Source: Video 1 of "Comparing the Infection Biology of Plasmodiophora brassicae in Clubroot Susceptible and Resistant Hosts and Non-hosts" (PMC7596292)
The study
Plasmodiophora brassicae is a soil-borne protist that lives inside root cells and causes clubroot. The authors inoculate ten-day-old seedlings of susceptible hosts, resistant hosts and non-host crops with resting spores, then examine root hairs, epidermis and cortex by confocal microscopy at set days after inoculation.

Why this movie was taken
It accompanies still images of the parasite in the root epidermis of resistant plants. It is a single greyscale, transmitted-light-type view of live, inoculated root epidermis, with no fluorescence colours shown. By file order and caption the plant is Brassica rapa ECD4, a resistant host. This is unsure: the caption mentions one epidermal cell, but the frames seem to show two adjoining cells, which fits the companion movie's caption (Brassica napus ECD10, also resistant). The related stills are from 7 days after inoculation; the day is not stated for the movie. 25 frames; frame interval and scale are not given.

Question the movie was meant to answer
What is visible inside the inoculated root epidermal cells of a resistant host, and does any of it change position or shape over time?

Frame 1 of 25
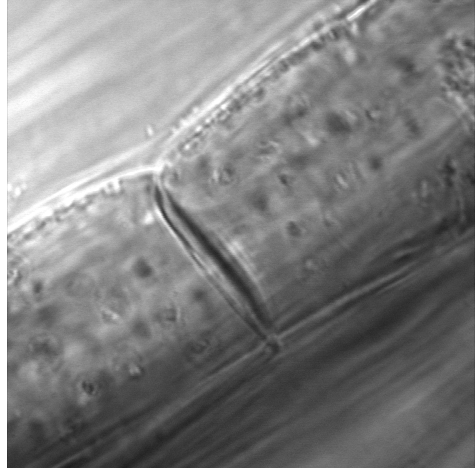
Two root epidermal cells lie end to end, separated by a cross wall, and both look intact and probably turgid: their outer walls bow outward between the junctions, and no protoplast has visibly pulled away from its wall. In a mature epidermal cell, a large vacuole normally presses the cytoplasm into a thin layer against the wall, where myosin hauls organelles along actin cables. The beaded row of granules just inside the outer wall fits that layer, and probably includes mitochondria, plastids and other small organelles.

*Plasmodiophora brassicae* zoospores are known to encyst on root hairs and inject their contents through the wall; primary plasmodia then cleave into zoosporangia, which release secondary zoospores (PMC8792839), including into the lumen of root epidermal cells (PMC9751365). Resistant Chinese cabbage lines also complete this early stage and restrict the later cortical one (PMC8792839), so a living, occupied epidermal cell would not contradict resistance.

Scattered compact bodies of similar size, some grainy, lie across both cells, and a denser granular mass sits at the far end of the larger cell. The scattered bodies could be released secondary zoospores or young plasmodia, but host organelles would look similar, since contrast here comes only from refractive index; the mass could be cytoplasm around a nucleus. One still frame cannot show movement; the coming frames can test whether these bodies swim, stream, jiggle, change shape or stay anchored.

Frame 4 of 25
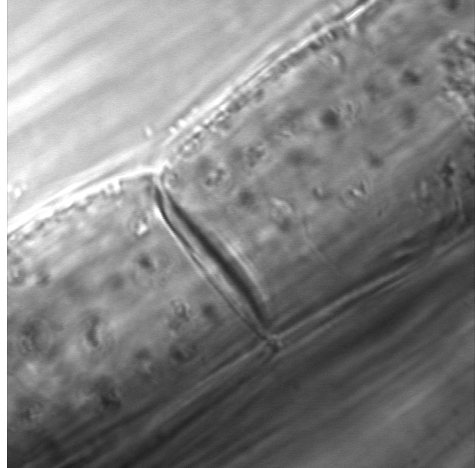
Bodies inside both cells are mobile, while the cells around them hold still. The cross wall, outer walls and dense granular mass at the far end keep their places, so this is movement inside the cells, not drift of the root. Some bodies keep to a small area: one compact dark body midway across the larger cell and another near its outer corner by the cross wall stay put, and others nearer the outer wall seem to fade and return, probably by moving through the focal plane. Most others change position and outline too much between frames to follow with confidence, and no shared direction emerges.

Independent movement without a common track argues against organelle streaming and fits separate particles in a fluid lumen. Secondary zoospores are the leading candidate: they are released into epidermal lumens (PMC9751365), and the companion movie, captioned as swimming secondary zoospores, shows bodies of similar appearance moving the same way beside clustered, walled compartments that look like zoosporangia. That is a comparison, not proof: no flagella can be made out here, and Brownian motion of organelles or vacuolar particles remains possible. Changing outlines may be tumbling or defocus. The beaded row along the outer wall barely moves, so it is probably anchored cortical or wall-associated material.

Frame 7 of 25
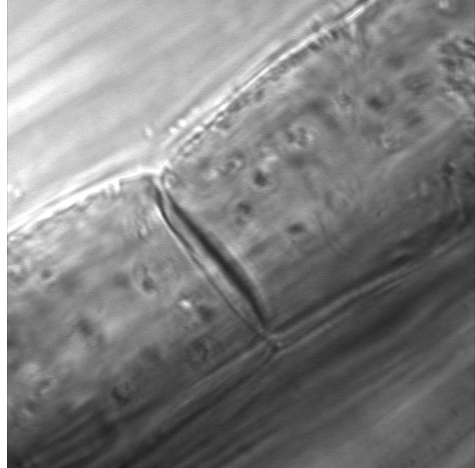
The bodies in both epidermal cells keep shifting in small, separate steps, with no flow carrying them together. One body in the smaller cell appears to creep inward over the interval, changing from dark and compact to open and ring-like, while a blurred dark body midway across the larger cell stays put. Several bodies resolve into clusters of granules of roughly one size. That fits secondary zoospores, each a small cell with refractile contents, though small plasmodia or grouped organelles would look similar. Tumbling or defocus could explain their changing outlines.

In the larger cell a faint thread crosses the lumen and shifts its position and curve from frame to frame. It is probably a cytoplasmic strand spanning the vacuole, though a tonoplast fold would look similar. Such strands, remodelled by actin and myosin in living plant cells, could hold or carry some contents, but no body can be followed riding this one. Its presence does not explain why so many bodies move independently; slow or confined swimming, or jostling in fluid, does so without a track.

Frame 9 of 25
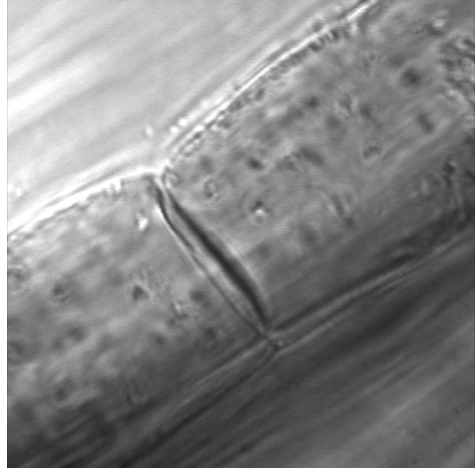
Bodies in the epidermal cells keep moving without net flow, and neighbours go different ways. Near the cross wall in the larger cell, a grainy ring-like body seems to step toward that wall in both intervals, and a granular cluster farther in shifts away from the outer wall. A dark body between them appears to move out and then back. Secondary zoospores swimming separately in the lumen would do this, and so would Brownian particles: two like steps by one body among many are common by chance. Pulling by cytoplasmic strands is possible, but no strand is seen attached to a moving body.

A straight line briefly appears along the cell's long axis beside the cluster, then is lost, and the earlier thread is no longer clear. Living plant cells rebuild strands through actin and myosin, so the host cytoplasm may still be active, although a strand can also leave the focal plane.

One compact body turns from dark to cup-shaped to bright-centred with faint surrounding rings, as a refractile particle does when it changes depth. The ring-like opening noted earlier may likewise be defocus, so neither shows a parasite cell reshaping.

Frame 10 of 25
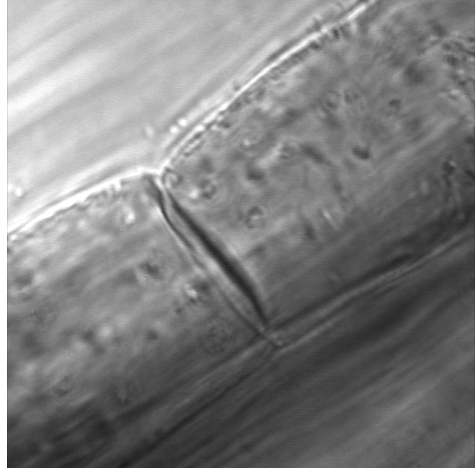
Opposing movements inside the smaller cell show that its bodies are not carried by whole-cell flow. Two neighbouring bodies near the cross wall appear to shift together, toward the cross wall and outer wall, while a bright body beneath the outer wall moves away from the cross wall. A shared strand or local eddy could carry the pair, but two independent swimmers or jostled particles would match in direction this well by chance in a single interval.

In the larger cell, the grainy ring-like body near the cross wall barely moves, so its earlier approach has slowed or was chance. The bright-centred body beside it stays close by but now resolves into a ring of granules, and a rounded granular patch becomes clearer in the smaller cell's inner corner. Each could be a secondary zoospore, a small plasmodium or grouped organelles.

The dense mass at the far end changes its grain more in this step than in any earlier one, without leaving its place. The walls do not shift sideways and their texture changes only slightly, so the mass may have rearranged internally, but a small change of focus could contribute. Newly resolved bodies therefore do not show parasite growth.

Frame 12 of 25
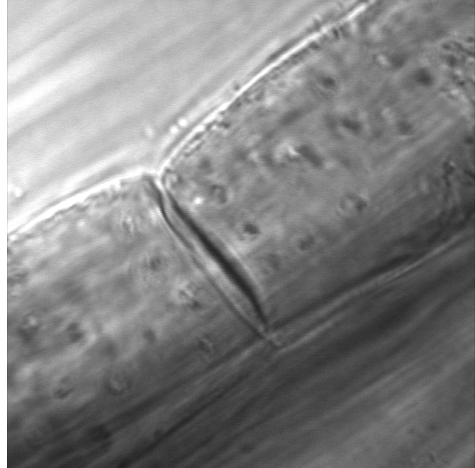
The bodies in both cells still take separate paths. If it is the same body throughout, a faint streaked object toward the larger cell's inner side takes two similar steps along the cell's long axis, away from the cross wall, and resolves into a ring. A secondary zoospore swimming briefly in one direction would do this, and so would an organelle carried slowly along actin; its changing look and only two steps also leave chance or mistaken identity open. The grainy body near the cross wall meanwhile shifts toward the inner side.

A dark, oblique strand-like element stays beside a bright granular body midway in this cell, lengthening and then shortening; probably different parts of a cytoplasmic strand come into focus, though an elongated organelle is possible. Unlike the free bodies around it, it keeps its place.

In the smaller cell, the paired shift does not continue: one body retreats and returns while its neighbour barely moves, which favours independent local movement over a shared current. The rounded granular patch becomes a smaller, compact body, so its earlier breadth was probably partly defocus, not a plasmodium's size.

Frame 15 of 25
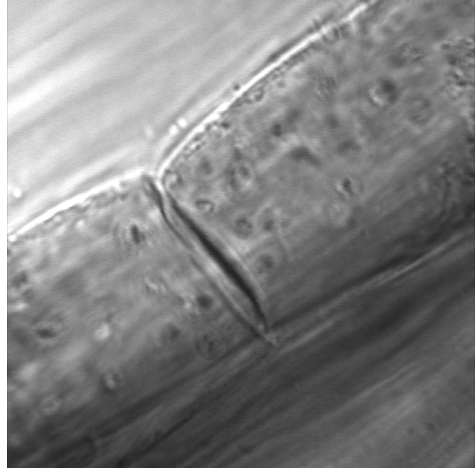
Both epidermal cells keep their contents in motion, but the apparent run in the larger cell does not continue. The ring on its inner side stalls and can no longer be separated confidently from a nearby body. The grainy body by the cross wall, if it is one body throughout, now moves away from that wall and toward the outer one, reversing its earlier approach. Reversal and stalling suit a swimmer that turns often in a confined lumen, or undirected jostling; they give no particular support to carriage along a fixed track.

In the smaller cell, a faint granular body drifts toward the inner side, while one nearer the outer wall stays put and turns from pale and diffuse to dark with surrounding rings, probably by changing depth. A cluster beside the cross wall now appears as a bright and a dark component; that could be two bodies coming into focus, so it does not show division of a plasmodium.

The oblique strand-like element midway along the larger cell holds its place as its bright companion fades. The companion may have moved or left the focal plane, so the fading alone does not show whether the two are attached.

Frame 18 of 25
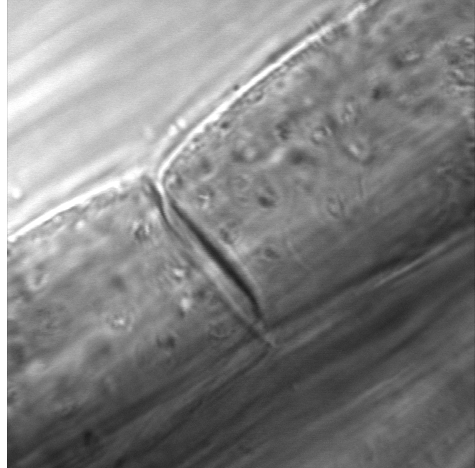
The epidermal cells still contain bodies that move piecemeal, and those only a few diameters apart behave differently. In the larger cell, a granular body near the cross wall, if it is the same one throughout, creeps toward that wall and then holds close to it. A neighbour farther inward hardly leaves its place. If these are secondary zoospores, some may be swimming while others rest against the cytoplasm lining the wall; tethered organelles or uneven crowding of jostling particles would give the same contrast.

The oblique strand-like element midway along this cell remains in place, and a bright patch reappears against its end, so the two may be one structure passing in and out of focus. Fine threads also show again toward the inner side, consistent with strands still spanning the cell.

In the smaller cell, a diffuse granular patch becomes compact and bright as it apparently shifts toward the cross wall. Refocusing could cause that change, so it does not show a plasmodium contracting. Both cells keep their outlines, with no visible collapse.

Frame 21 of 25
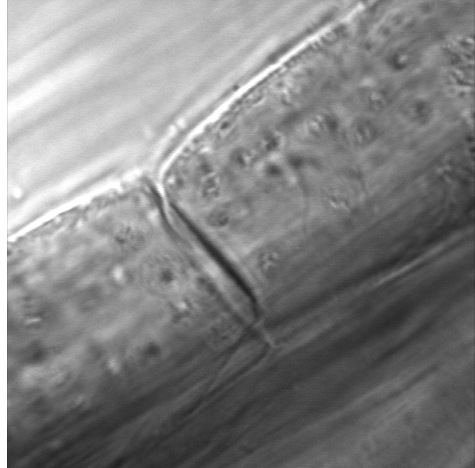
A bright body in the smaller cell seems to pause and then run. If it is the same one throughout, it hardly moves at first and then takes two similar steps toward the outer wall. A zoospore that stops and starts, or an organelle pulled intermittently by myosin, would look like this, but a nearby dark body could have turned bright by changing depth, so chance or mistaken identity remains possible. Its neighbours do not follow: a granular body near the outer end of the cross wall edges away from that wall and then stalls, which argues against bulk flow.

The pair beside the cross wall stays local. Its outer member passes from compact and bright through broad and granular to dark-centred with rings, so the apparent broadening is probably defocus, not a plasmodium growing.

In the larger cell, two granular bodies keep close to the cross wall, so not everything in the lumen is roaming. A curved thread becomes visible running inward from beside the strand-like element midway, probably a cytoplasmic strand that moved or came into focus; no body is seen travelling along it.

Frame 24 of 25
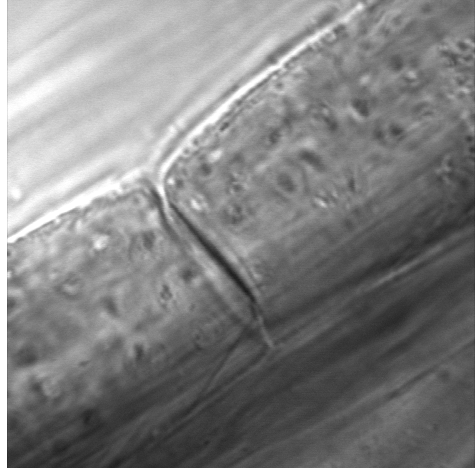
The smaller cell shows the longest apparent run so far. If it is the same body throughout, the dark-centred outer member of the pair by the cross wall takes three steps the same way, toward the outer wall and away from the cross wall. Its granular partner moves little overall, then steps away from the cross wall. One body moving alone fits a swimming zoospore at least as well as an organelle hauled along actin, and rules out shared flow; with so many bodies moving, an occasional three-step run is also expected by chance. The bright body's earlier run does not clearly continue: a similar one appears farther from the outer wall.

In the larger cell, one granular body drifts away from the cross wall while another moves off, then returns against it, so neither is firmly held there. The strand-like element persists beside a body that resolves into a ring, while the curved thread stays visible at first and is shorter or less clear by the end. Bodies still change appearance, without clear growth or division. The walls and the far granular mass keep their places, although the grain of the mass changes. Label-free contrast alone leaves the bodies' identity open.

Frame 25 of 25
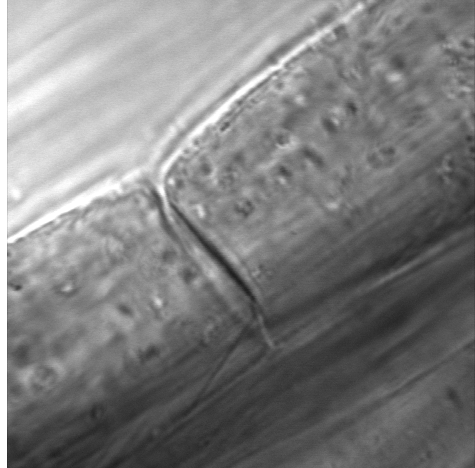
The epidermal cells end the movie with their bodies still shifting independently. In the smaller cell, the dark-centred body that stepped three times toward the outer wall now appears to jump back inward and toward the cross wall, if it is the same body. Two dark bodies farther in also shift slightly, but a granular neighbour turns bright and compact as it changes place, and a body beside the cross wall holds still. Separately moving secondary zoospores, some active and some resting, would explain this mixture, as would jostled organelles; whole-cell flow would not.

A diffuse patch deeper in this cell resolves into a rounded granular body. It could be a zoospore or a small plasmodium, but grouped organelles look similar, and focus alone could reveal it.

In the larger cell, the strand-like element stays anchored while nearby bodies change place or appearance. Contents therefore remain mobile in cells with intact outlines. Together with the companion movie, this makes secondary zoospores the likeliest identity for many of the free bodies, but the movie shows no clear parasite growth, division or host-cell collapse, and without a label it cannot prove which bodies are *Plasmodiophora*.

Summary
Two adjoining root epidermal cells contain many compact bodies of similar size that move separately. The likeliest reading is secondary zoospores of *Plasmodiophora* in the lumen, where they are known to be released (PMC9751365). The companion movie, captioned as secondary zoospores swimming in resistant ECD10, shows similar bodies moving beside clustered, rounded, walled compartments that look like zoosporangia; most neighbouring cells there are much quieter. It shows one main occupied cell, though its caption says two, so the captions, and hence the hosts, may be exchanged. Only frame numbers give time.

By frame 4, bodies were changing place in both cells, and they continued to frame 25. Most of the moving pattern is lost from one frame to the next, without net displacement. Apparent runs (frames 9–12, 18–24) are no more frequent than undirected steps would give, so the movie does not demonstrate myosin transport or tethered pulling. It also cannot separate slow, frequently turning swimming from Brownian motion. A few structures stay: the strand-like element, and a dark body near the larger cell's outer corner.

The walls do not shift sideways, but the appearance of the outer walls, inner edges and cross-wall junction changes progressively together, as slow focus drift would produce. Some changes in the bodies are therefore optical. Neither cell collapsed.

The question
Inside both cells are compact bodies, granular clusters and rings; the larger also shows an oblique strand-like element, fine threads and a dense granular mass. Many bodies change position: frames 1, 12 and 25 have different arrangements, and in frames 9–12 and 21–25 neighbours move separately. Shape change is not established, because compact, cup-like and ringed views also arise with depth. Secondary zoospores are the best-supported identity, by comparison with the companion movie; no flagella or label proves it. If correct, primary infection had reached zoospore release in this resistant host, consistent with other resistant *Brassica* lines (PMC8792839). The movie shows neither parasite growth nor how resistance works.

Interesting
First, are the free bodies swimming? They move independently in two intact cells, but their directions look random. Fast imaging with a known frame interval, a flagellar or parasite label and uninoculated or killed controls would separate swimming, Brownian motion and organelle transport. Zoospore identity is likely; active swimming is less certain from this movie alone.

Second, the oblique element in the larger cell persists while nearby bodies move (frames 9, 12, 25). It could be an anchored strand, a tethered organelle or a parasite structure. I am fairly sure it persists, but unsure what it is. Actin, mitochondrial and parasite labels in z-stacks would separate these.

Third, the dense mass at the larger cell's far end keeps its place but changes its grain abruptly between frames 9 and 10, when the walls change only slightly. Internal rearrangement, a small focus step or both are possible. The kinked cross-wall end and diverging lines of frames 21 and 25 instead follow the gradual change seen at other walls, so focus drift is likeliest there. Time-lapse z-stacks with DNA, membrane and wall dyes would decide.

